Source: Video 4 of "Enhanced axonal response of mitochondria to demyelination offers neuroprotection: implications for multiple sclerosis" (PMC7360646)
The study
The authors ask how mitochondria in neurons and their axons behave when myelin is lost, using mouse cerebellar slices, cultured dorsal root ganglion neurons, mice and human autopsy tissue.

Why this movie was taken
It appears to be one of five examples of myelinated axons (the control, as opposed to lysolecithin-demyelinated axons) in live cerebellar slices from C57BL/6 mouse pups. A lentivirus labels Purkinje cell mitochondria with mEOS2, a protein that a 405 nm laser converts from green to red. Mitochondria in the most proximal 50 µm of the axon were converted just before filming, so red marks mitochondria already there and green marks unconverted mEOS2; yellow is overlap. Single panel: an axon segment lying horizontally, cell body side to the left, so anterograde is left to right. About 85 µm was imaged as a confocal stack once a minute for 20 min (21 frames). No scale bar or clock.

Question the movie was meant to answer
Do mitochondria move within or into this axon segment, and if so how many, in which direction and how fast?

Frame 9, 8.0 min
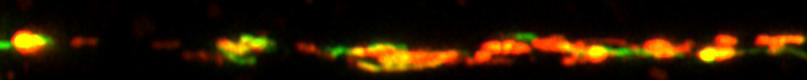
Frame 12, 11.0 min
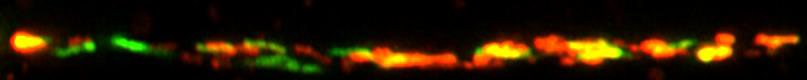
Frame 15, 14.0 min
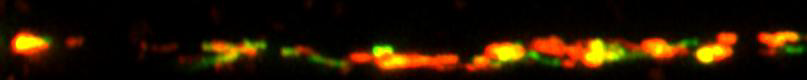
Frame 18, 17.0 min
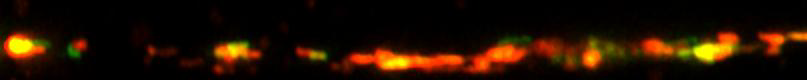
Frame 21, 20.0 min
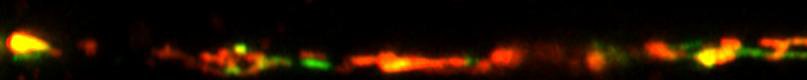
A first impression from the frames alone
Candidate retrograde run by a dim converted mitochondrion, hidden among residents of the same label. Seen: a thin converted strand absent at 17 min lies on the distal side of the first resident group at 18 min. It is gone from there at 19 min, when a similar strand lies on the group's soma side. At 20 min extra converted material lies further toward the soma, over the small residents. My notes read these as separate extensions, but the ordered positions also fit one elongated organelle passing through the group toward the soma. On an assumed 85 µm field the steps are roughly 8 µm and then 4 µm, or about 0.07-0.13 µm/s. Known: dynein-driven retrograde traffic occurs in axons. Inference: 'no clear retrograde run' may partly reflect low contrast, because a converted organelle moving among converted residents is hard to see. Tubule extension, or several small mitochondria shifting, remains possible.

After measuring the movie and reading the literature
Possible backward run by a red-tagged mitochondrion
In one one-minute step near the end of a nerve-fibre movie, a red-tagged mitochondrion may have slid about 7 micrometres back towards the cell body into a parked cluster; this is an ordinary kind of movement, seen more clearly in one of five sister movies, and the fibre is probably the myelin-stripped one rather than the control.

Mitochondria in this Purkinje axon mostly sit in parked groups while newly made green ones travel through. The question was whether a converted (red) mitochondrion also ran backwards, hidden among red neighbours.

The limits come first. There are one-minute projections with saturated residents and no raw stack, so nobody can say here whether the strand was a free organelle; its thin tail touches the group. Red signal is not conserved through the last frame, and its normal variation is large.

What is seen: a red strand appears for one frame, at 18 min, just distal of the first group. Mean red there goes from about 8 to 83 and back to 6, with little green, too red for bleed-through. In the next minute that stretch loses 49 thousand grey levels and the group gains 40, the only one of 20 intervals with such a pair, and the group gain stays at 37-45 for any plausible crosstalk. The next distal stretch gains nothing. One step of about 7 micrometres towards the soma is the simplest reading, at about even odds. Part of the loss belongs to a yellow mitochondrion that also left, and a retracting tubule or two coincident events would look similar. After that step the centre of the excess stays still while red rises again, so a continued run is not supported. Some of the apparent soma-side strand is residue under a bright green tubule.

In one of five other movies, MOESM3, a red rod travels towards the soma from x 765 to 502 over frames 14-20, at about 3 micrometres a minute; at the last frame the brightest red lies back at 548. In another, MOESM5, a green mitochondrion runs towards the soma with pauses. Three showed none by eye. So both kinds of run can occur here, which makes the candidate plausible but does not prove it. Motor, cause and any link to demyelination are untested.

The paper counts retrograde green mitochondria in the distal 20 micrometres and reports more after demyelination; a converted one moving inside the segment would be missed. Figure 1c, labelled demyelinated, matches this movie at every second frame, so it is probably not the control. It shows the 18-min strand but not the 19-min frame. The supplementary Word file was unavailable.

Retrograde movement between stationary sites is already documented in cerebellar slice axons (PMC4551771), and in other axons. This is a modest, unresolved example of familiar traffic; its use is a reminder to track red movers as well.

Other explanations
1. A tubule extended from the first group and retracted (0.25). For: its thin end joins the group. Against: the group does not lose red when the strand appears (+2.0) and gains about 40 above its earlier level afterwards; saturation (78 px) could hide some loss.
2. Separate events (0.2): the strand left distally while other red or yellow material entered the group, for example with the green tubule that arrived from the soma side by frame 20. For: one-minute sampling, anterograde steps of about 90-120 px/min, and a further rise in total red at frame 21, which needs some extra input. Against: no gain at x 340-460 at frame 20; a faster object could overshoot that window, and beyond it focus is lost.
3. Focus change or rotation of residents (0.05). For: up to 4 px local shift of the group and distal defocus. Against: single-frame appearance while neighbouring residents look unchanged.
4. Green bleed-through or codec (under 0.03 for the strand at frame 19). True for the hatched red patches at frames 20-21.

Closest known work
Nearest: PMC7360646 (source, opened): same axons, retrograde mitochondria counted and plotted. Left over: converted mitochondria moving inside the segment are not followed.
PMC4551771 (opened, passages): mouse cerebellar slice axons; 32.6% of mitochondria retrograde-motile in controls, moving from one stationary site to the next. Same behaviour; no photoconversion, inflammation instead of demyelination.
PMC3876979 (opened, passages): retrograde mitochondrial traffic in saphenous axons in vivo, about 0.36 um/s in the passage read; different nerve.
PMC7896009 (opened, passages): mEos-converted mitochondria in zebrafish axon terminals are lost within a day, retrograde transport needed; similar label, other system and time scale.
PMC8310771 (abstract opening only): mitochondrial transport in Purkinje axons.
What remains new is only one example (MOESM3) and one candidate (this movie) of a converted resident moving to the soma side in this preparation.

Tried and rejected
Plain maximum kymographs saturate over residents. A second retrograde step at frame 21 was rejected: static centroid, red not conserved. Bleed-through was rejected for frame 19, accepted for hatched patches at frames 20-21. Crosstalk sensitivity and an all-interval search were added: the paired change survives, conservation is weak. Origin in the third group was tested and left open. The yellow mitochondrion at frames 17-18 (x 280-327) is much greener than the strand, so not the same object, but its own departure by frame 20 contributes to the distal loss.

